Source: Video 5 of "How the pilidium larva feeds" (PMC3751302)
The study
The authors use high-speed video of lab-reared pilidia, the planktonic larvae of the nemertean worm Micrura alaskensis, to study how they feed on small single-celled algae. The larvae studied were about two to four weeks old.

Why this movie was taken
It is a close view of the larval margin with food present. A live, unlabelled larva is held by suction on a glass capillary (top left) in seawater with the cryptomonad alga Rhodomonas (small dark free cells). It is seen in frontal view, looking along the slot between its two lappets, the two flaps pointing down. A primary ciliated band runs along the lappet margins; it includes beating cilia and, at intervals, single long non-beating cilia. Transmitted light (apparently DIC), greyscale, one focal plane, so objects go in and out of focus. Recorded at 500 frames per second (2 ms per recorded frame), played about 16x slowed; whether any frames are repeated or held is not stated. Black areas are empty padding. An enlarged, contrast-enhanced inset, apparently of a lappet margin, covers the upper left in at least the last frame. Scale bar 50 µm.

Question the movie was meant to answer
How do the path of an algal cell, the movement of the lappets and the cilia at the lappet margin relate to each other in space and time?

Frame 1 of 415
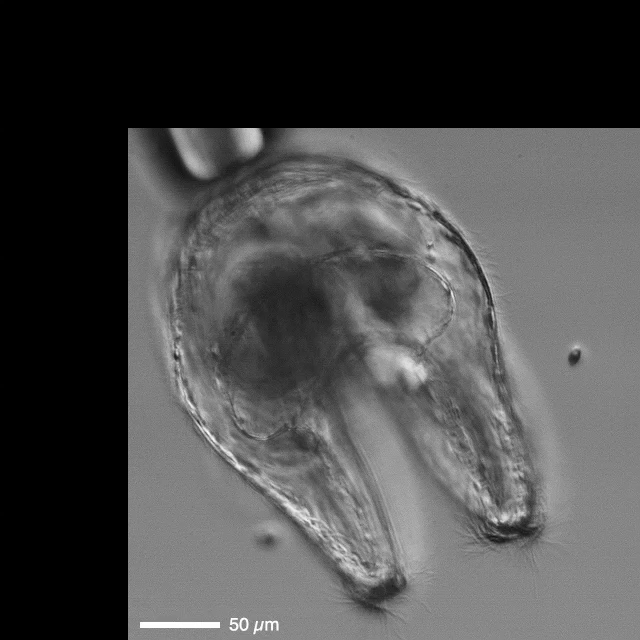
The pilidium is a swimming larva that catches microscopic algae with its own body wall. A thin epithelium forms a dome over a blind gut and extends into two lappets, which flank a space, the vestibule, leading up to the mouth. Along the lappet margins, the primary band's beating cilia drive water past the larva. On the vestibular face of each lappet lies a second, inner band that beats the opposite way [PMC5655816]. The long, non-beating cilia are probably sensors; in another pilidium, cells with one long cilium connect to the marginal nerve [PMC3670813]. Feeding pilidia combine ciliary currents with specialized movements of lobes and lappets [PMC5299685]. The movie follows alga, lappet and cilia together at millisecond resolution to see how.

At this moment the larva appears to be at rest in its feeding posture. Both lappets are extended and parted, and the slot between them holds no alga in focus. Dense cilia crowd each lappet tip, with longer, straighter ones splaying beyond them. One sharp *Rhodomonas* cell lies about 45 µm outside the body wall, on the side away from the capillary; another, out of focus, lies outside the opposite lappet. Neither touches the band. The dark masses in the dome are probably the stomach, coloured by earlier algal meals, perhaps with juvenile rudiments beside it.

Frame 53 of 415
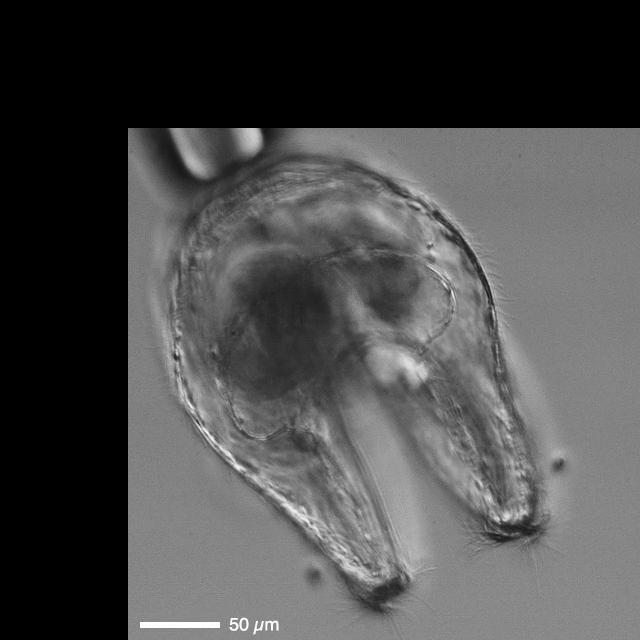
The larva's cilia are drawing water along the outside of the body toward the lappet tips, and both algae are riding in that current. Because the capillary holds the larva still, this water movement probably represents the same ciliary work that would propel a free pilidium dome-first.

The sharper *Rhodomonas* cell has travelled about 70 µm alongside its lappet in roughly 0.1 s, at a fairly steady 0.6–0.7 mm/s, and closes to roughly 20–30 µm from the wall. The blurred cell converges on the opposite lappet's tip at about half that speed. *Rhodomonas* can swim, but smooth paths this fast, both heading toward the margins, favour transport by flow.

The tip cilia keep moving from frame to frame, well above the flicker of the surrounding water, as expected of a beating primary band. They overlap too much to give one clean beat rate. Neither lappet bends, and neither alga has visibly reached the band, so there is no capture response yet.

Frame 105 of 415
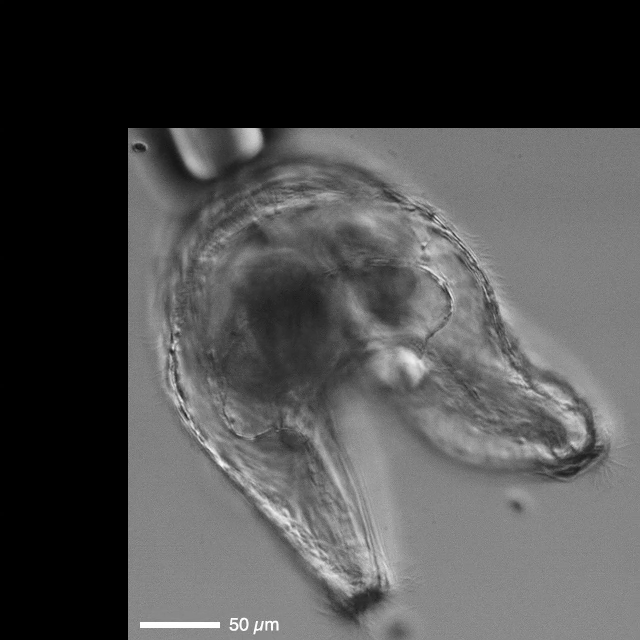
The larva has now responded: the lappet nearest the sharper alga swings outward and widens the vestibule entrance. That *Rhodomonas* cell first speeds past the lappet tip, curves around it just beyond the dense cilia, and comes almost to a stop in projection. The lappet starts to bend then, and within about 2–4 ms the alga turns toward the slot. In some 22 ms the tip sweeps about 55 µm outward and toward the dome, folding at mid-lappet, while the alga moves nearly 50 µm inward on a diverging path, reaching about 3 mm/s.

This near-synchrony suggests that the opening vestibule pulls in water and the alga with it, though redirected ciliary flow could contribute. The speed and the sharp fold point to muscle contraction. The trigger may be touch or flow sensed by the long, stiff cilia. The alga passed close to their reach, but it was out of focus and no contact is visible.

The opposite lappet swings outward too, by about 13 µm and starting a few milliseconds later, without folding. The second alga rounds that tip and heads briefly toward the slot, then turns back as the lappets part, so the widening does not draw in every nearby cell. Ingestion has not occurred.

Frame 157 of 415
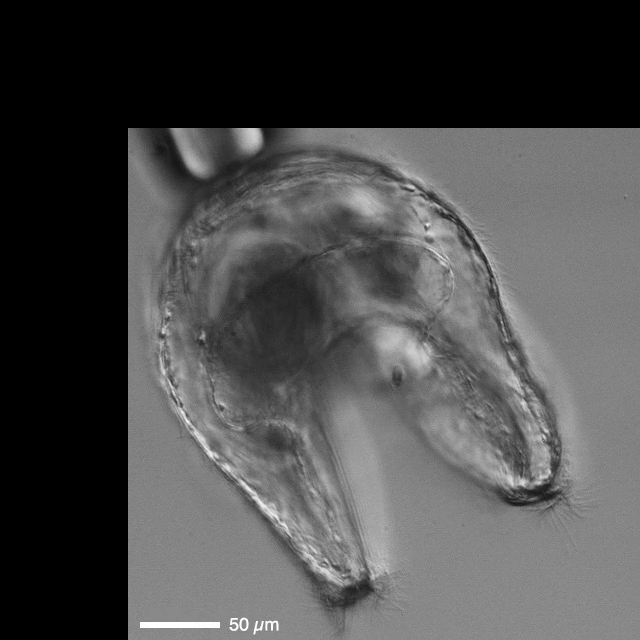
The pilidium has brought the *Rhodomonas* cell into the vestibule, and the lappet is returning to its resting posture. The tip swings almost 20 µm further out over the first 22 ms or so, then recovers about 50 µm over roughly 80 ms as the mid-lappet fold straightens. This is much slower than the outward sweep and would fit muscle relaxation with elastic recoil, though antagonist muscles could contribute.

The larva's cilia also change pattern. From about 20 ms after the bend began, cilia on the slot-facing side of the opposite lappet stand out and beat visibly, while movement below that tip falls. The flared lappet's slot-facing margin stays nearly quiet. These are probably the inner band's cilia. Companion sequences of this species show that band erecting opposite the entry point but resting where the alga came in, and it may help fence the prey inside.

The alga travels about 110 µm past the lappet rim toward the vestibule roof, covering over half of that while the lappet is still flared, then slowing. It keeps moving inward as the lappet comes back, so opening suction alone cannot explain the whole path. Cilia inside the vestibule probably take over. The roof and gut outline also shift toward the dome's apex, which might enlarge the cavity.

The other alga leaves past the opposite tip, uncaptured.

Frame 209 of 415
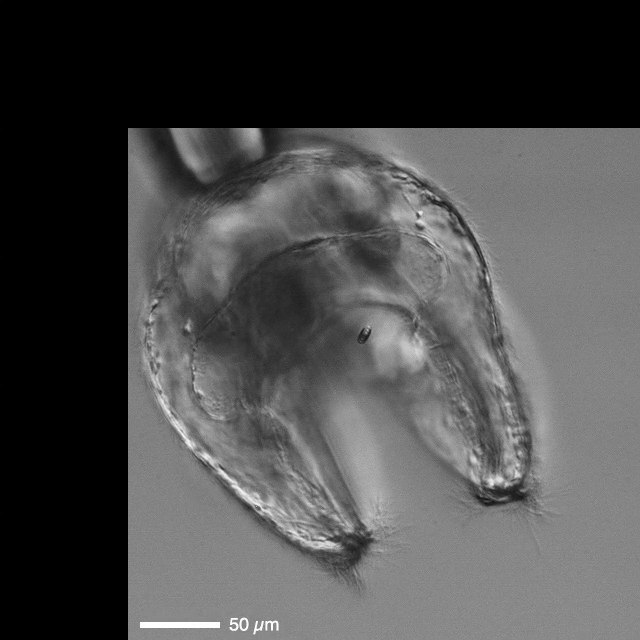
The pilidium's second lappet, the one nearest the capillary, now contracts after staying extended while the alga came in. Its tip first creeps about 10 µm over some 55 ms, then draws a further 20 µm or so toward the dome in about 45 ms, as the outer wall bulges and the vestibule roof and gut outline rise. Muscle shortening is likely, though some tilt out of focus could exaggerate it. Meanwhile the lappet that flared keeps returning, its tip moving inward almost 20 µm, so the gap between tips narrows from about 133 to 103 µm. Cilia on the slot-facing side of the shortening lappet stay erect and active. Together the narrower slot and these cilia could help retain prey, though a delayed, wider contraction of the body would look similar.

The *Rhodomonas* cell moves another 33 µm inward, slowing from about 0.45 to 0.2 mm/s and coming into focus. It does not speed up when the second lappet retracts, so that contraction adds no obvious suction. Cilia inside the vestibule remain the likelier carrier, perhaps the paired ciliated ridges of the esophagus [PMC3014920], which are not resolved here. The alga is still distinct beneath the roof, with no sign of being swallowed.

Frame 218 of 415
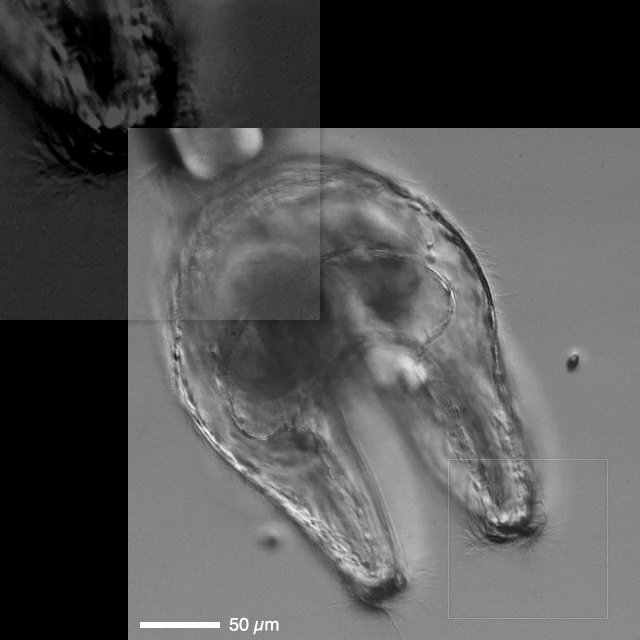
The apparent sudden return of both lappets to rest is the recording restarting, so it shows no relaxation or prey release. Within one step the *Rhodomonas* cell vanishes from the vestibule, and two algae reappear where they were at the start, the sharper about 45 µm outside the wall. Up to that step the larva is still filmed live: the captured alga creeps inward at about 0.2 mm/s and cilia keep moving. The recorded passage therefore ends with slow transport still under way and no visible swallowing.

The restart does allow a before-and-after comparison. After capture, the tips are about as far apart as at rest (roughly 100 against 95 µm), but both sit about 23–34 µm nearer the dome, with the vestibule roof raised. The larva therefore had closed the slot without regaining its full length, which fits continuing muscle shortening, though a small whole-body shift contributes.

The inset now fading in enlarges the margin of the lappet that will flare, its dense cilia seen before the alga arrives.

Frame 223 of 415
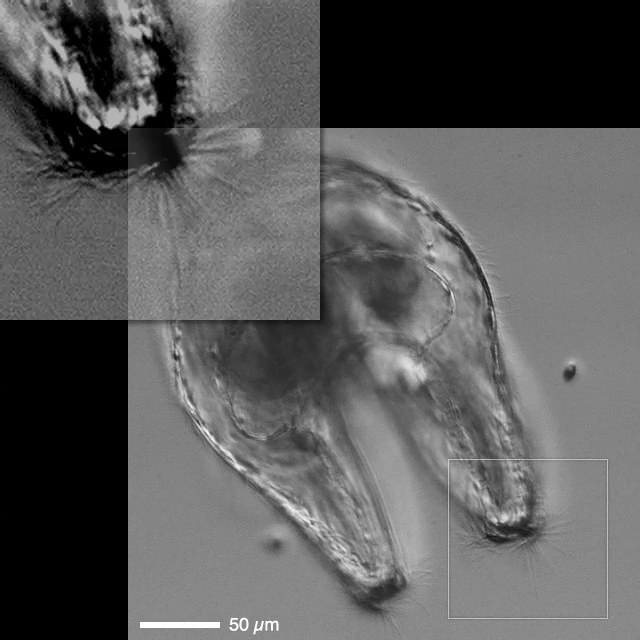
The larva is again in its pre-capture state, with cilia drawing water and algae toward the tips while both lappets stay still. This is the same encounter replayed, so it is not independent evidence of a second approach. The sharper *Rhodomonas* advances about 6–7 µm along the body wall in small, even steps, and the blurred one moves about 4 µm toward the opposite tip. No frame here looks held, so these distances correspond to roughly 0.65 and 0.4 mm/s, close to the earlier estimates.

The enlarged margin now shows the primary band more clearly. Dense cilia crowd the tip of the lappet that will flare, and sparser, straighter ones fan well beyond them. That reach would suit probing the water before prey gets to the band, although sensing remains a guess. Beating cannot be judged yet, because the inset is still fading in and the dome shows through it, which also makes cilium length unreliable.

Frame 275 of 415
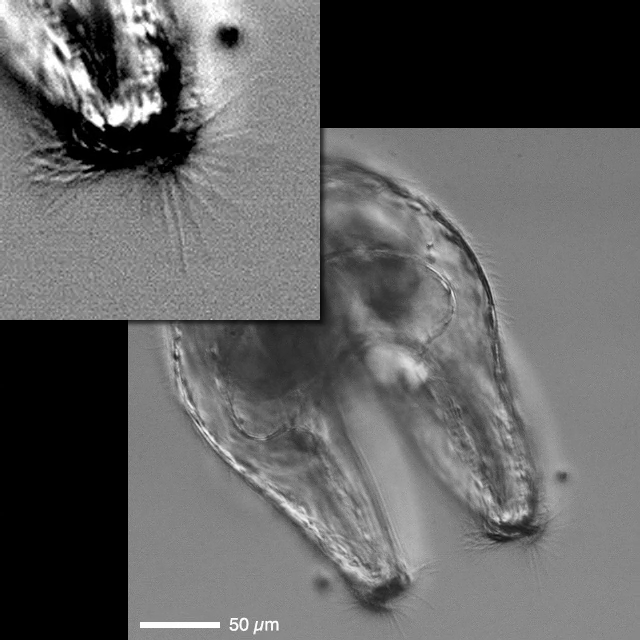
The pilidium's marginal band now separates into two kinds of cilia. The shorter, dense cilia at the lappet tip are constantly rearranged, fanning, bunching and briefly curving. A long, straight cilium extends roughly 30 µm beyond the band and holds almost the same position and angle throughout. This supports an actively beating band carrying stationary cilia, although the short cilia overlap too much to yield one clean beat rate even frame by frame. A cilium that stays still in moving water must be stiff enough to resist the flow, which would suit a sensor or mechanical probe.

The replayed current carries the sharper *Rhodomonas* about 66 µm along the lappet (about 0.6 mm/s) while it drifts out of focus, and the blurred alga about 39 µm. The nearer alga ends roughly 20 µm short of the outermost cilia visible in this plane. Neither lappet has bent and the long cilium has not been deflected, so the larva shows no response before prey gets closer.

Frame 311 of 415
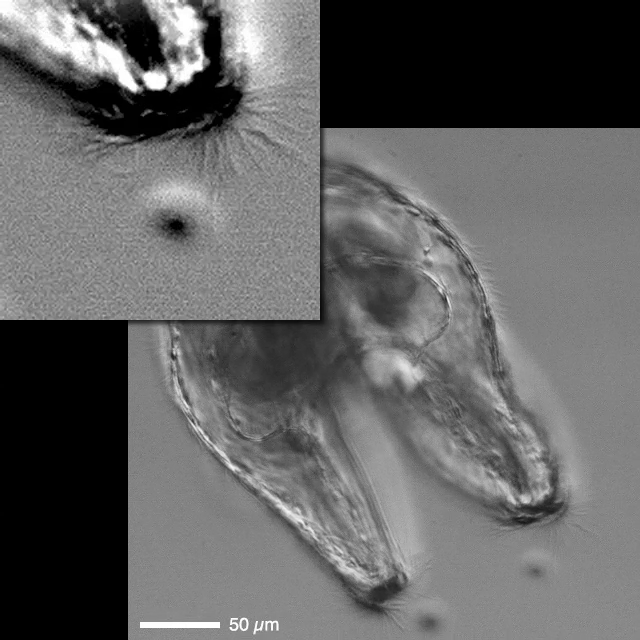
The pilidium bends its lappet only after the *Rhodomonas* cell has rounded the tip and almost stopped. The alga accelerates to roughly 1.7 mm/s beside the tip cilia, then slows over some 28 ms to under 0.2 mm/s in projection while the lappet is still motionless. Opening suction therefore cannot cause that braking. The cell may be leaving the fast stream, or moving in depth, since its image blurs. The cilia on the outer flank of the tip show no drop in activity beforehand, so an arrest there is not supported.

Within about 8 ms the lappet tip then jumps 17–20 µm outward and toward the dome, creasing the outer wall. The alga turns toward the slot at the same time, so suction remains plausible for this step.

The alga's image meets the long, still-straight cilium about 20 ms before the bend and lies over it almost until the bend starts, which allows triggering by touch or flow. The cilium is not visibly deflected, and the blurred alga may lie at another depth, so contact is unproven. The second alga also rounds its tip, but that lappet does not fold, so passing nearby is not sufficient.

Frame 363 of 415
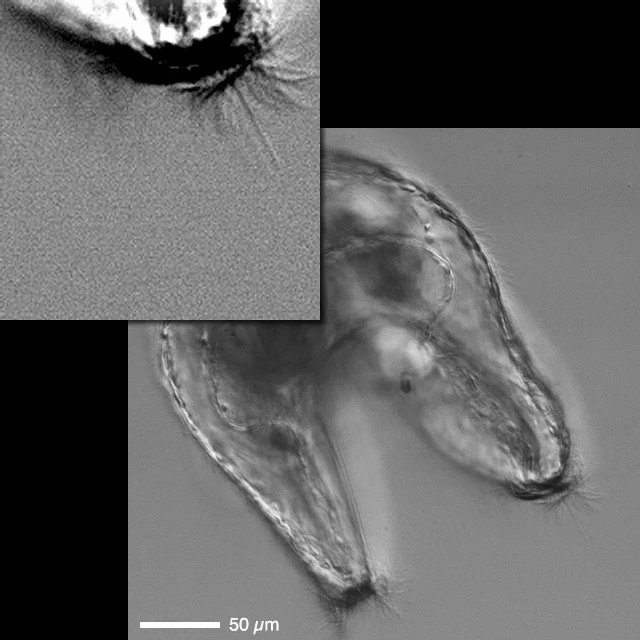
The pilidium's lappet flare and the alga's inward run now separate in time, so flare-driven suction can explain only the first part of capture. This is the replayed encounter, not a new one. The tip sweeps about 40 µm outward in 18 ms while *Rhodomonas* moves nearly 50 µm toward the slot (about 2.7 mm/s on average), as suction predicts. The tip then hovers near full flare for some 18 ms, yet the alga still covers about 28 µm at 1.5 mm/s. Coasting is negligible at this scale, so something must keep moving the water, probably cilia inside the vestibule, perhaps helped by the rising roof.

The alga slows to about 0.45 mm/s beneath the roof, unswallowed, while the lappet recovers about 40 µm. At the returned tip a long, straight cilium is visible again.

The opposite lappet swings about 20 µm outward, mostly within 35 ms, which widens the slot without folding. Its slot-facing cilia, probably the inner band, become active about 20 ms after the bend and stay so. The flared lappet's inner margin remains nearly still, leaving the alga's route clear. The ciliary switch is therefore also sided, opposite to the fold.

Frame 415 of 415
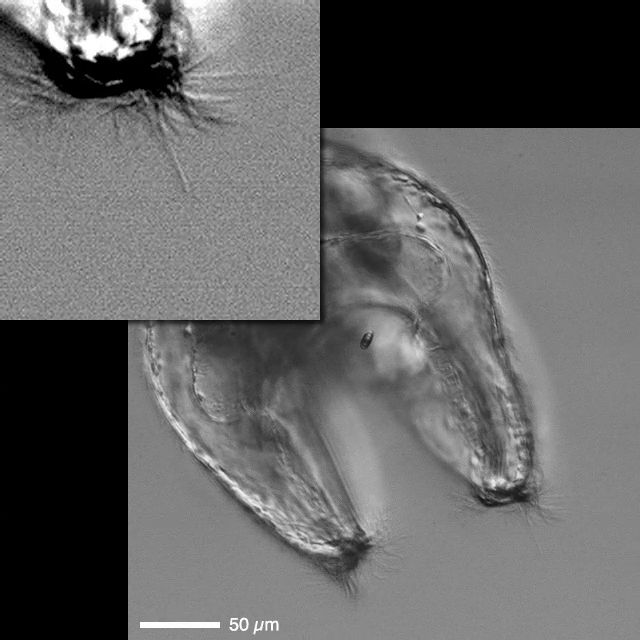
The pilidium ends the capture with staggered muscle actions, while the *Rhodomonas* cell is carried deeper on a slower current. This is the replayed encounter. The flared lappet's tip recovers about 25 µm, mostly in the first 70 ms or so, as expected of relaxation and recoil. The opposite lappet creeps from roughly 130 ms after the first bend and shortens fast only from about 180 ms, once that return has nearly finished. Conduction across so small a body should take far less time, so this is probably a separately timed command or a slower muscle, rather than one spreading twitch.

The alga moves about 37 µm, decelerating from roughly 0.45 to 0.25 mm/s with no surge during the shortening. That again favours ciliary transport. The closing slot perhaps hinders escape, and so may the opposite lappet's slot-facing cilia, still erect and active.

The long cilium stays straight as its lappet returns while shorter neighbours keep rearranging, consistent with a stiff probe ready for the next cell. Retention is shown; swallowing is not.

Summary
The pilidium brings algae to its lappet tips on a current probably made by its beating ciliary band, then captures one by moving its body wall and changing its ciliary pattern. Times assume 2 ms per frame; no frame is repeated. Until about 186 ms both lappets stay still. *Rhodomonas* drifts along one lappet at about 0.6 mm/s, speeds round the tip and almost stops. At about 188 ms that lappet folds, its tip sweeping about 55 µm in 22 ms and 77 µm in all, and the alga turns into the slot at up to 3 mm/s. The opposite lappet swings outward about 20 µm without folding. About 20 ms after the bend, its slot-facing cilia, probably the inner band, become active, while those of the flared lappet stay nearly still. The flared lappet mostly recovers by 310 ms as the alga continues beneath the vestibule roof, probably carried by cilia there. The opposite lappet creeps from about 315 ms and shortens fast from about 370 ms, narrowing the slot. At 428 ms the alga is retained, still creeping inward, and not visibly swallowed. A second alga rounds the other tip, turns back and escapes. The second half replays this encounter, so the movie documents one capture.

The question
The movie answers partly. The order is clear: the cell rounds the tip and nearly stops, the lappet bends (frame 94, replayed at 308), and the cell turns inward within 2–4 ms. Suction by the flare fits the first part of its path. Continued inward travel while the flare holds and recovers (frames 112–157, replayed to 371) needs another drive, probably cilia. At the margin, short cilia keep moving while a long one stays straight, and the alga's image overlies it from about 20 ms before the bend. Contact is unproven because the alga is out of focus. After the bend, slot-facing cilia switch on opposite the entry side, as in companion sequences of this species. One encounter cannot establish the trigger.

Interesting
1. The alga slows from about 1.7 to under 0.2 mm/s before the lappet bends. Outer-flank tip cilia show no arrest, so the cell may leave the fast stream, move in depth, or meet cilia outside the focal plane. Confidence in the slowing is moderate because it is a projection. Two-plane imaging with tracer beads, comparing passes with and without a bend, would separate these.

2. The response is staged and sided: one lappet folds, slot-facing cilia rise on the other about 20 ms later, and that lappet shortens fast about 180 ms after the bend. This could be separately timed commands that admit and then fence in prey. The timing is clear; the purpose is a guess. Many captures, calcium imaging of muscle and band, and touching one lappet with a microprobe would test it.

3. One alga triggers a fold, while another rounds the opposite tip, heads briefly toward the slot and is turned away as the lappets open. The larva may require close contact, or may suppress a second capture while handling the first. Confidence is low, since depths differ and there is one case. Algae or inert beads delivered singly and in pairs at controlled distances would distinguish these.

